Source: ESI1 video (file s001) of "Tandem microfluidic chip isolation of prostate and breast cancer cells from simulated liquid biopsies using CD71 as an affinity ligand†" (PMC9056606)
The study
The authors spike cultured human cancer cells (PC-3 prostate or MDA-MB-231 breast) into blood and run it through microfluidic channels coated with antibody against CD71, the transferrin receptor, to test this as a way of capturing tumour cells.

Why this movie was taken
It belongs to the MDA-MB-231 concentration study. Lysed blood spiked with MDA-MB-231 cells, most likely at 10% of leukocytes (a companion video shows 0.1%; the file has no caption), was pumped at 0.20 mL/h for 30 min through a PDMS-on-glass chip with five parallel 1 cm herringbone channels, fed from the inlet through narrow 100 µm channels into 1000 µm capture channels. Unbound cells are washed out with 3% BSA in PBS. Cancer cells carry MitoTracker Green; blood cells were stained with propidium iodide. The view appears to combine white light (chip structures) and fluorescence (bright white cells), and the field of view changes between first and last frames. Playback speed, frame interval and scale are not stated.

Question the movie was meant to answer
Where in the channels are stained cells found, how many, and are they single or grouped, still or moving?

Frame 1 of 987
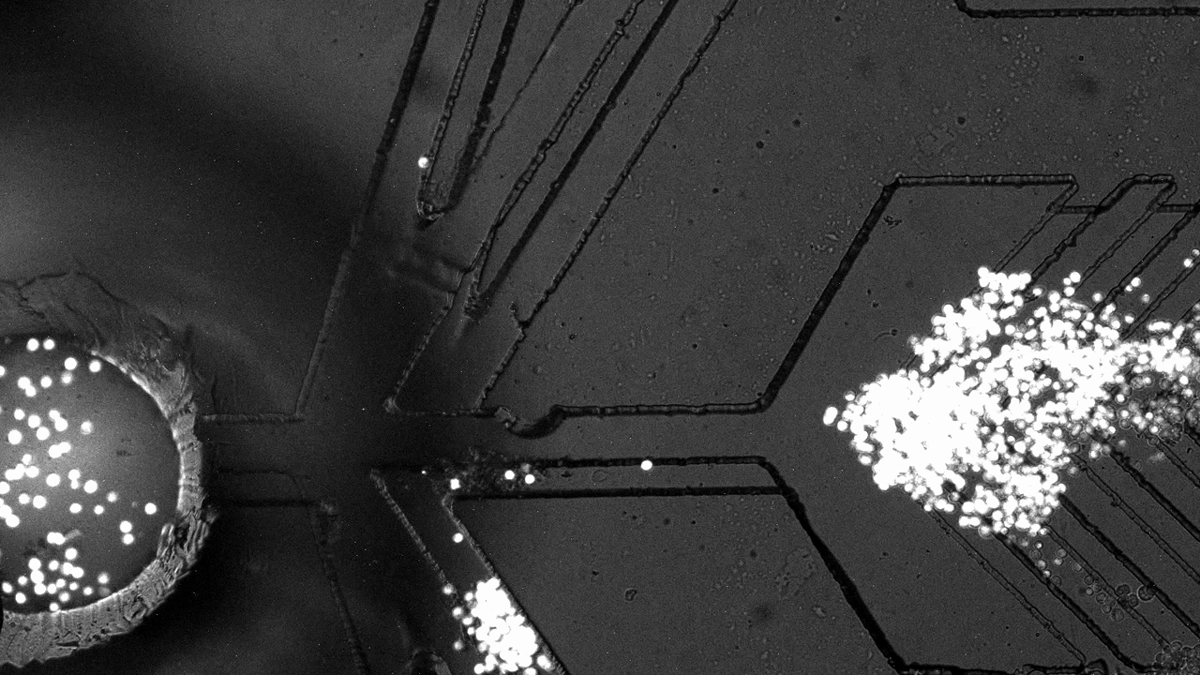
MDA-MB-231 breast cancer cells divide quickly and need iron, so they typically display abundant transferrin receptor (CD71), which imports iron-loaded transferrin. The chip exploits this: antibody on the channel walls should grip CD71 as cells brush past, while most resting leukocytes, which carry little of it, should wash away. Whether a cell stays depends on bonds forming faster than shear breaks them. Herringbone grooves stir the flow to bring cells to the walls, and widening from narrow feeder to broad capture channel slows the fluid, giving receptors longer to bind. The experiment asks where cells stop when cancer cells are plentiful.

Here many cells have already accumulated. Round, separate cells sit in the inlet well, and a few lie singly along the central feeder. Just beyond the widening, hundreds crowd into a dense mass reaching into the first grooves, and a smaller pack occupies a lower branch, while the visible upper branches are almost empty. Loading is therefore uneven. Slower flow and antibody binding probably seeded the central mass, but settling, cell-cell sticking or jamming could do the same. Saturated brightness hides individuals in its core, and without a colour distinction MitoTracker-labelled cancer cells cannot be separated from propidium iodide-stained blood cells. One frame cannot show which cells are held.

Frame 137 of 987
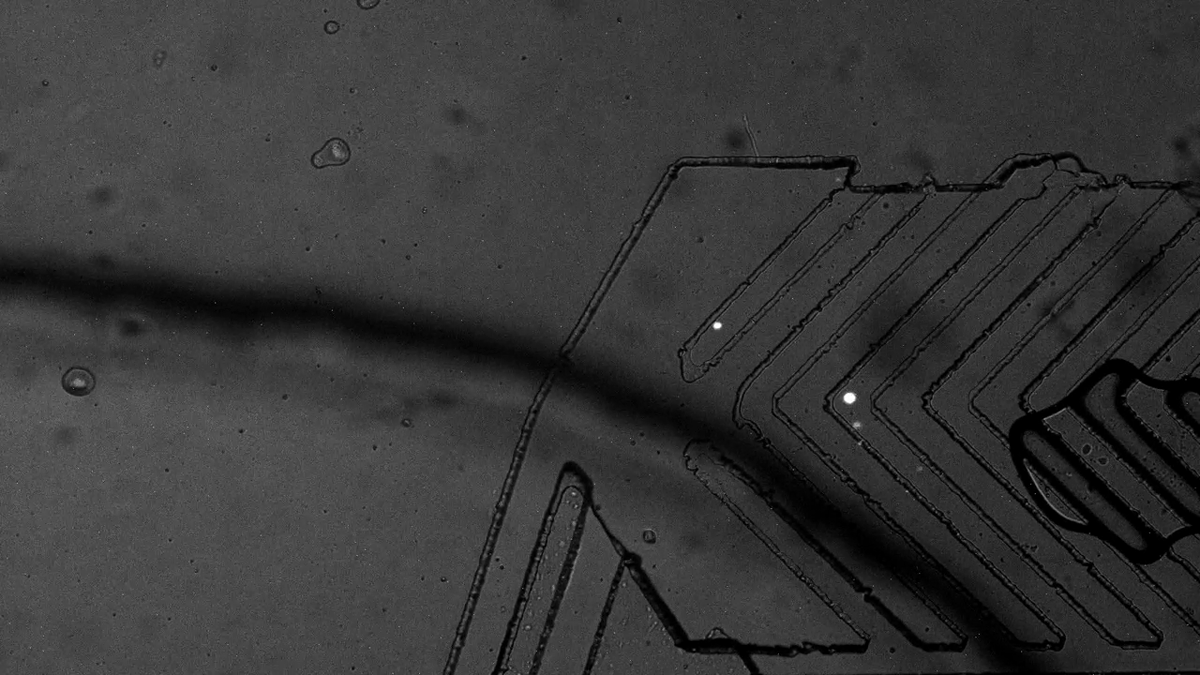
Fluid is still passing through the chip while the stained cells stay put, so those at the outer entrance are held against flow. Before the stage moves, a faint streaked body, probably a cell, runs up the outermost upper feeder away from the inlet. In the outer channel, small, round, unstained bodies, perhaps leftover blood cells, drift downstream one after another at about 14 µm per frame, taking the channel as 1000 µm wide. They pass two bright cells that do not move. That fits CD71 bonds gripping the wall, though non-specific adhesion would look the same.

The stage travels from the central channel past its upper neighbour to the outermost upper channel, so the thinning of cells is a difference between places and not a washout. The neighbouring entrance held scattered single cells and small groups around its grooves, so the nearly empty upper feeders I noted earlier did not mean empty channels. The entrances seen so far hold fewer cells toward the upper edge, perhaps because the branches received unequal flow. A thick-edged pocket, probably trapped air, spans grooves in the outer channel and could divert flow or strip cells from the wall.

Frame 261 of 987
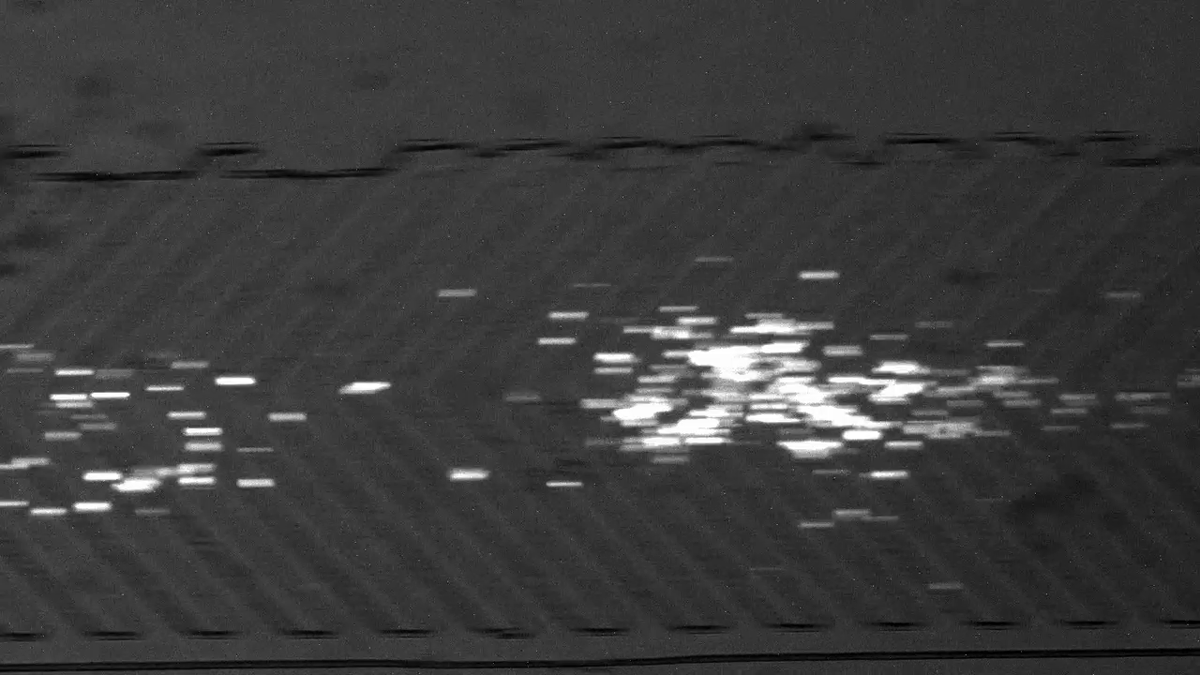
The outer channel has retained many cells, but in separate patches well beyond its entrance. More than a hundred stained cells lie past the pocket: a loose group just downstream, a sparse gap, then a dense patch around the groove apices, with the channel's sides nearly bare.

When the stage paused, singles, pairs and clumps all kept their places while a few small unstained bodies still drifted downstream through the channel, so these cells resist at least gentle flow. The present streaks are stage motion, since the channel walls smear too. Uniform CD71 capture should thin out gradually downstream, so these patches suggest local control, probably stirring at the apices, slow flow behind the pocket, or already held cells snagging others. Dark, unstained granules collect beside the dense patch, perhaps lysed-blood debris, which favours some non-specific trapping. Holding still against flow shows adhesion or trapping, not which molecule holds, and brightness does not identify cancer cells.

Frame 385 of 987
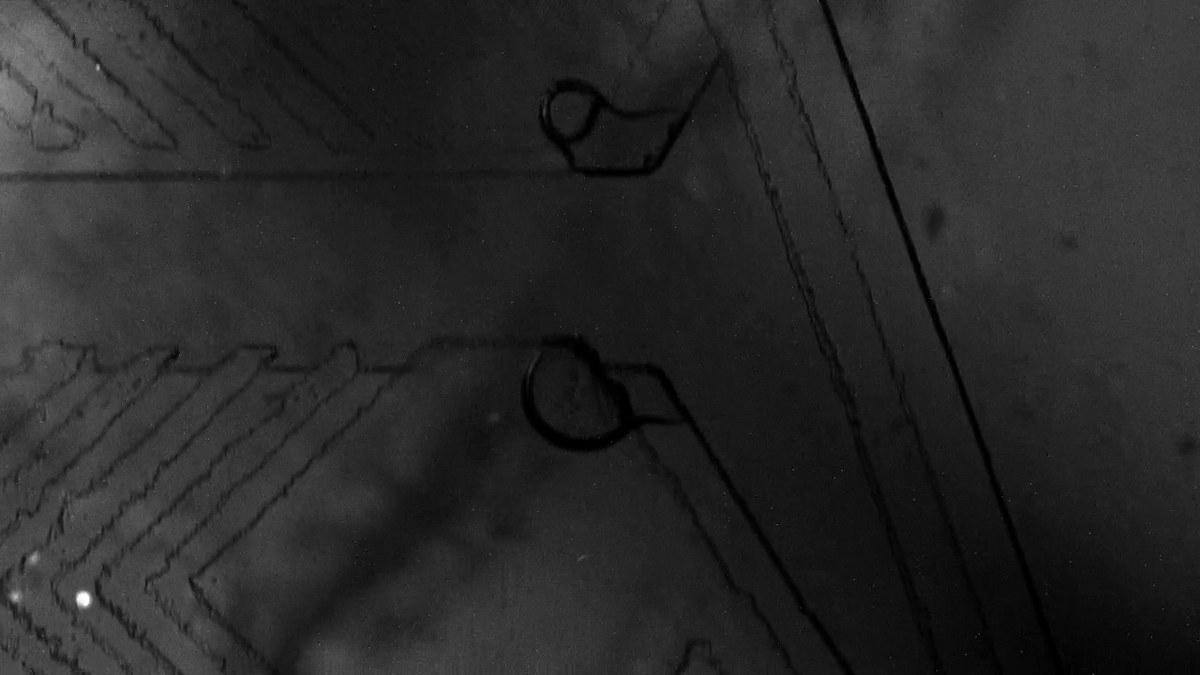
Retained cells become scarce toward the outlet. Along the outer channel, the dense patch gives way to small clumps at successive groove apices, then pairs and singles, with only a handful in the last grooves and none evident in the outlet. The neighbouring channel ends similarly, with one bright cell and a couple of fainter ones at its final apices. These differences appear as the stage travels; no cell is seen to detach or migrate.

This thinning fits CD71-rich cells being depleted upstream as they bind, and weakens my argument that the patches count against antibody capture. Clumps near the midline apices suggest that groove-driven flow, or settling into grooves, delivers cells there, and that early arrivals may snag others. An empty outlet does not prove complete capture, because the BSA wash would already have carried unbound cells away. Rounded, dark-edged pockets at the outlet corners, probably trapped air, may also have distorted local flow.

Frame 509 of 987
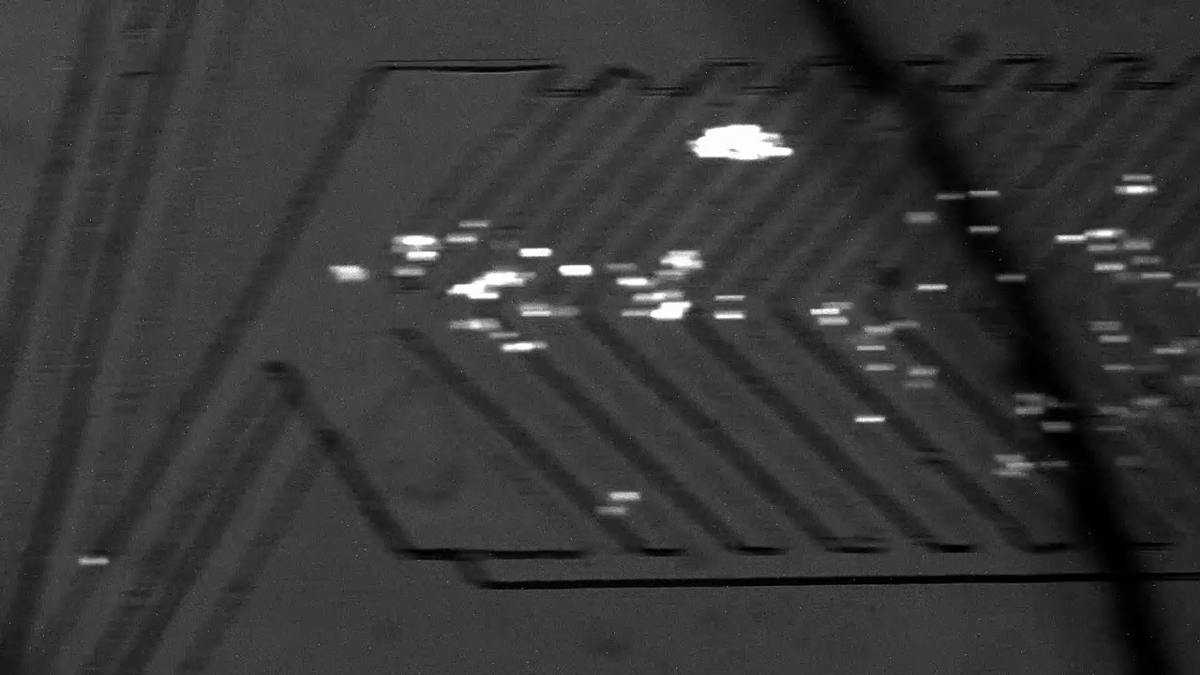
The neighbouring channel has retained cells mostly in its upstream half, the gradient expected if CD71-rich cells bind early and leave fewer to bind later. Followed from outlet back to entrance, its cells go from singles and small clumps at the groove apices to dense midline patches, then a broader crowd a little downstream of the entrance. The first grooves hold fewer, so capture does not simply peak at the entrance; probably cells need several grooves of stirring before they reach the wall often enough. The scattered cells at its mouth were a poor guide to this channel, which holds at least a few hundred.

A tight clump of roughly twenty round cells sits away from the midline. It probably arrived as an incompletely dissociated aggregate, or grew as held cells snagged others. Dark granules again lie among cells at the apices, so passive trapping still competes with antibody capture. Cells and clump keep their arrangement relative to the grooves; the streaks are stage motion.

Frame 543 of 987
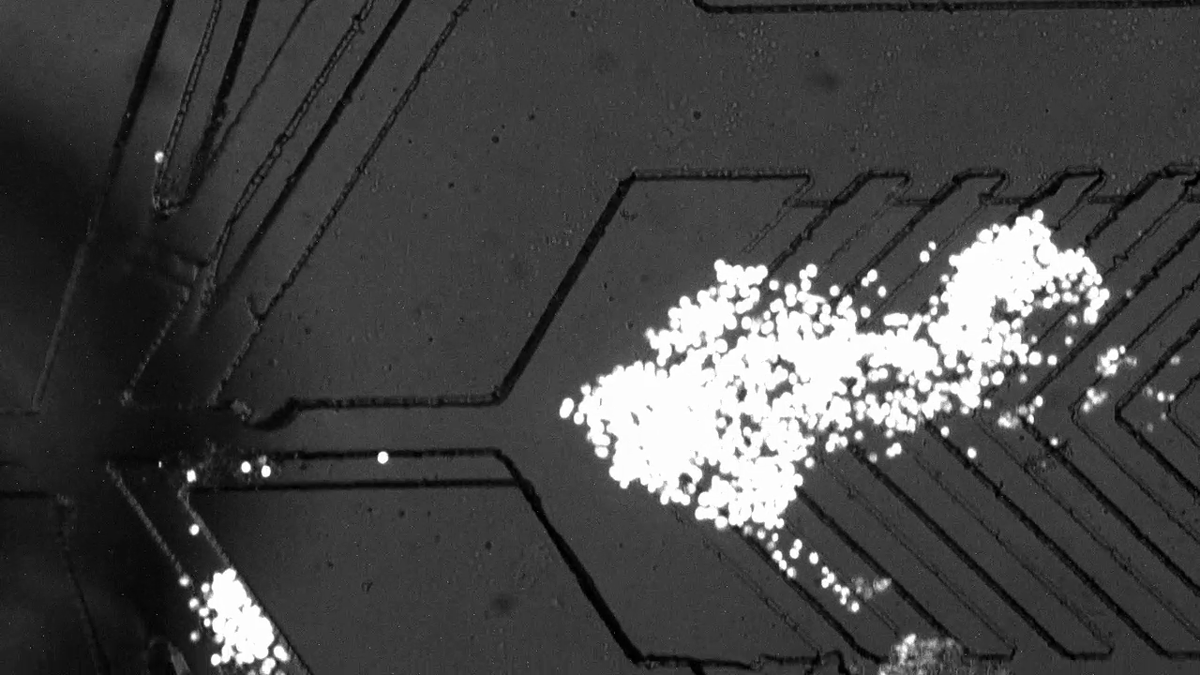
The central channel has retained many hundreds of cells at its mouth, and they hold the dense, pointed mass noted at the start; the vertical smearing is stage travel from the neighbouring channel. Its cells stay round and sit edge to edge. That suggests tethering without spreading, or simple packing, since CD71 bonds need not trigger spreading.

The mass begins before the first grooves, so this channel weakens my idea that cells need several grooves of stirring before capture. Slowing at the widening, a heavier cell supply, or cells piling onto earlier arrivals probably matters more. Along one lower groove a near-single file trails off the mass, as if the groove guided cells that flow had carried or shed. Beyond the mass, only scattered, dimmer cells are visible.

The compact pack in the lower feeder sits where the narrow passage should raise shear, which favours jamming or clumping over antibody capture, unless that branch's flow had stalled. A dim, mottled clump at the lower wall is cut off by the field edge, where cells image poorly, so its make-up cannot yet be read.

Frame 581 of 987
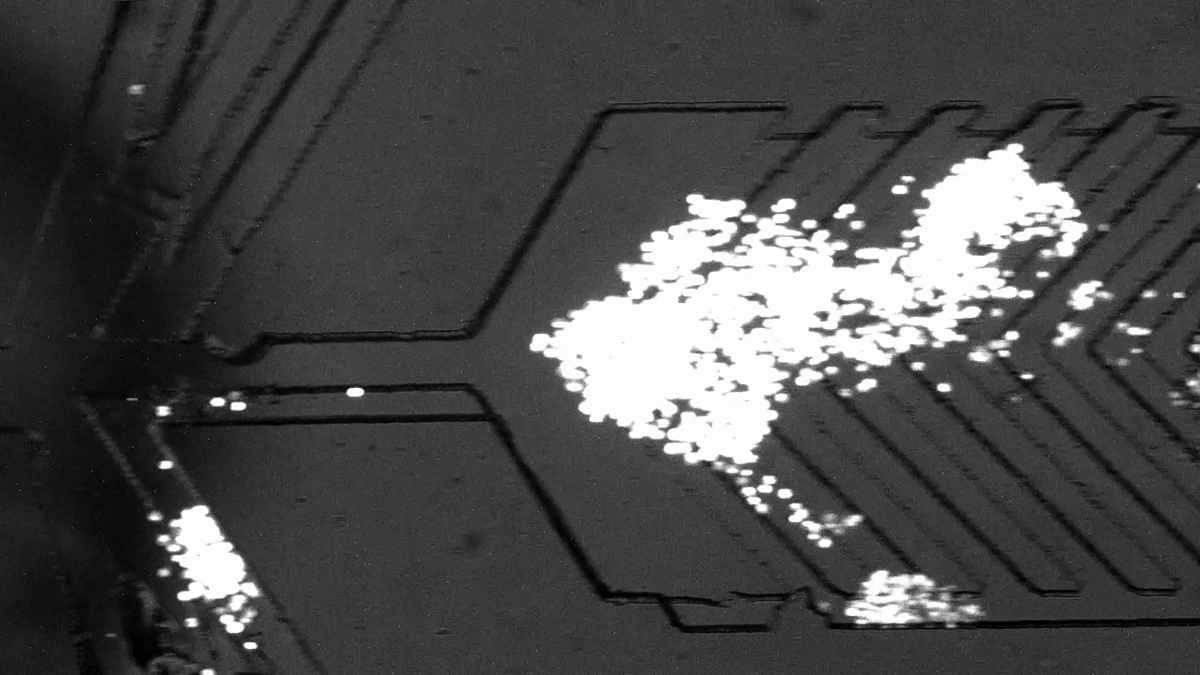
The central mass holds its arrangement: while the stage rests, the singles at its margin, the file leaving it and the pack in the lower feeder keep their places. No cell rolls, detaches or arrives, so the crowd is stably retained in whatever flow remains; the final sideways smearing is stage travel resuming along the channel. No unstained bodies are seen drifting past here, unlike in the outer channel, so flow through this crowded branch may be weaker, though the glare could hide them.

The clump at the lower wall now resolves into dozens of bright, round stained cells with some dimmer material. It brightened as it moved in from the edge of the field, so uneven imaging probably explains the change, and dimness near the edge is a poor guide to cell state.

The file points along a groove toward this clump, at the groove ends, which strengthens the idea that grooves carried cells sideways before they lodged. A few pale, ring-like cells at the file's tip took up little stain, or lost it; their identity is unclear.

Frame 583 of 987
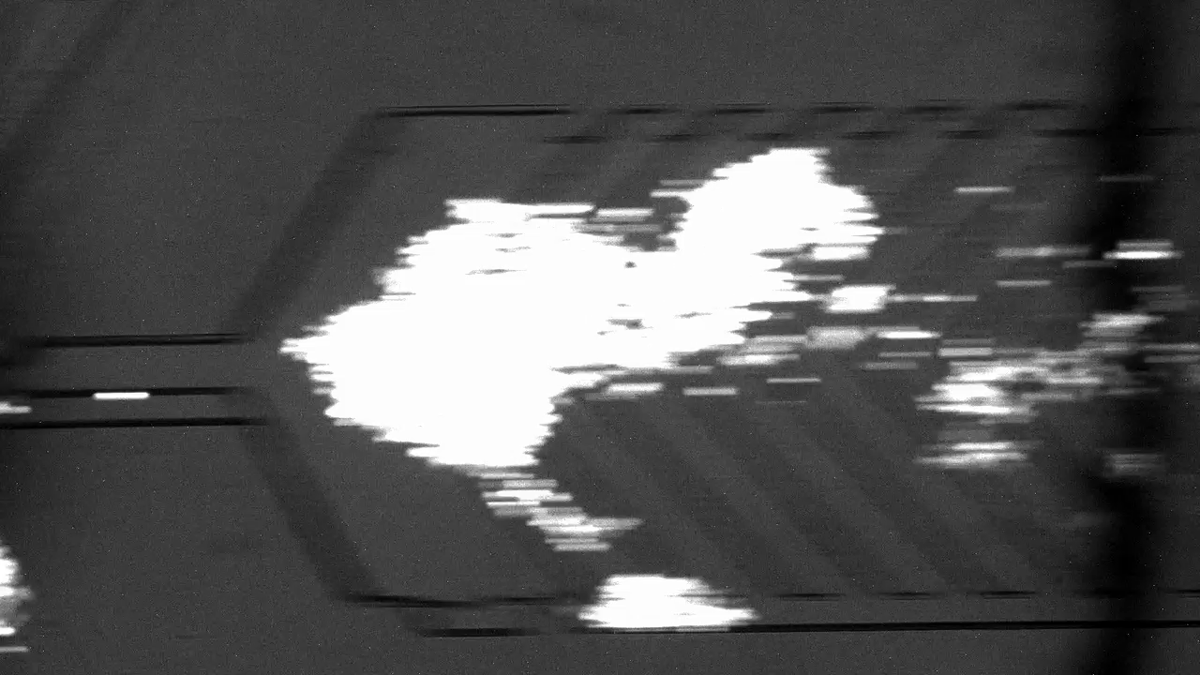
The retained cells did not rearrange over these two frames. The mass, the file and the clump at the groove ends shift together with the channel walls, and single cells are drawn into streaks of similar length and direction, so this is stage travel and not cells streaming off. Gaps between cells close only because their bright images smear together, so the mass has not become more compact.

The travel brings in a second group in the central channel, a few grooves beyond the mass and around or just below the midline. My earlier statement that only scattered cells lay beyond the mass was limited by the field of view. A sparse zone separates the two groups, much like the patches in the other channels, which suggests that cells getting past the entrance crowd are again delivered locally by the grooves, probably before CD71 binding or snagging holds them. This group's mottled, dimmer look cannot be read as damage or debris while it is blurred near the field edge.

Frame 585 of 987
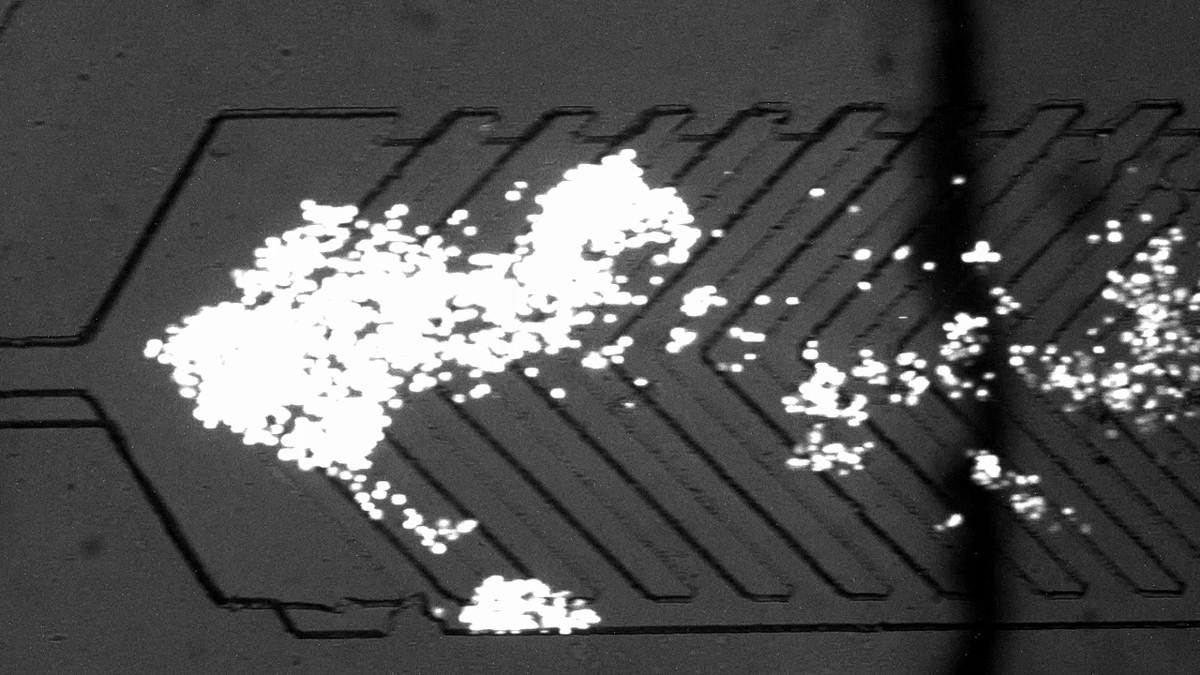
The retained cells keep their positions relative to the grooves, and with the image sharp again the mass opens into round cells with cell-sized gaps through much of its middle. Packing is tightest at the mouth-facing tip and in the upper lobe. The mass is therefore not a uniform plug, and bare floor on both flanks leaves room for fluid to pass. That makes simple jamming less sufficient here and leaves room for many cells to be held individually, though snagging on neighbours could look the same.

The mottled second group also resolves into bright, round cells, which argues against debris. It is the start of a chain of small clumps along the midline apices, leading to a larger, looser crowd farther downstream. Below the midline, a short cluster slants parallel to the grooves, repeating the file nearer the entrance, so grooves probably steer cells sideways before they lodge. Capture in this channel clearly continues well past its crowded mouth.

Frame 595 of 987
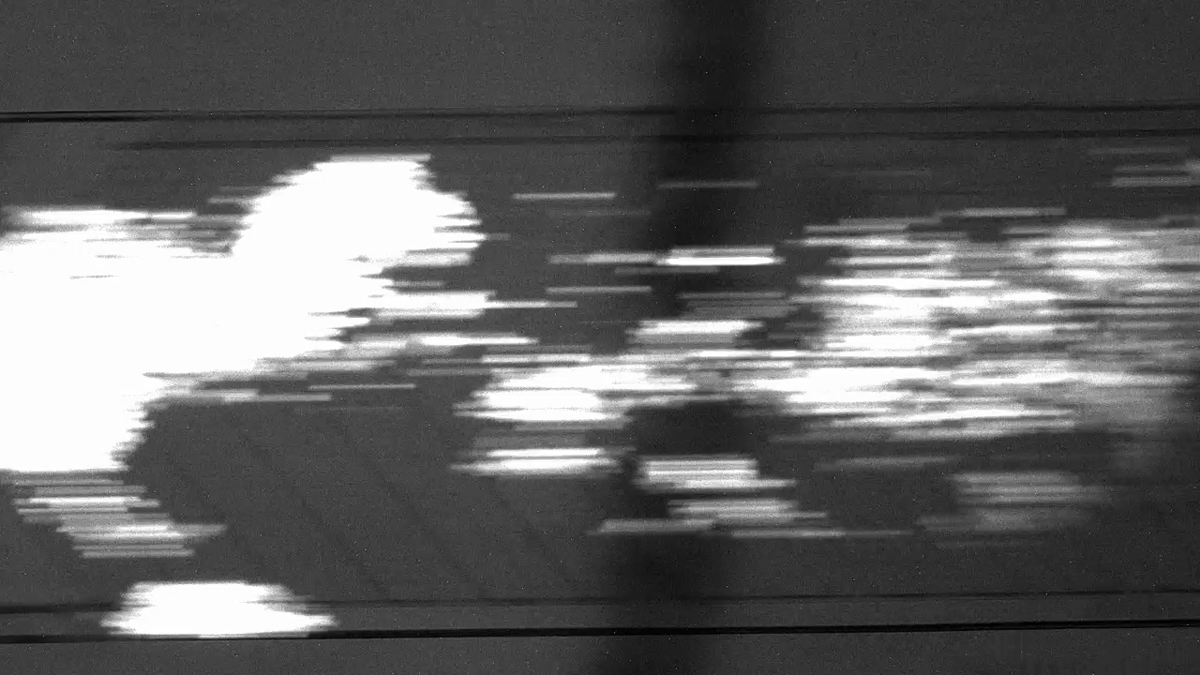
The retained cells stayed where they were. During a brief stage pause the mass at the mouth sharpened into round cells, and every cell I can follow, including the file and the clump at the groove ends, kept its place relative to the grooves. The final streaks are stage travel, all of similar length and direction.

The sharper view shows small gaps even near the mouth-facing tip, so I overstated its tightness from a slightly smeared image. An oval body, probably two touching cells or one elongated cell, sits at the very front, barely touching the cells behind it. With nothing upstream to wedge it, floor adhesion is plausible, perhaps through CD71, although stopped flow or contact with cells behind could also hold it.

Farther along, the looser crowd continues, with another group entering below the midline. Retention therefore extends deeper into the central channel, but smearing prevents counting or separating cells there.

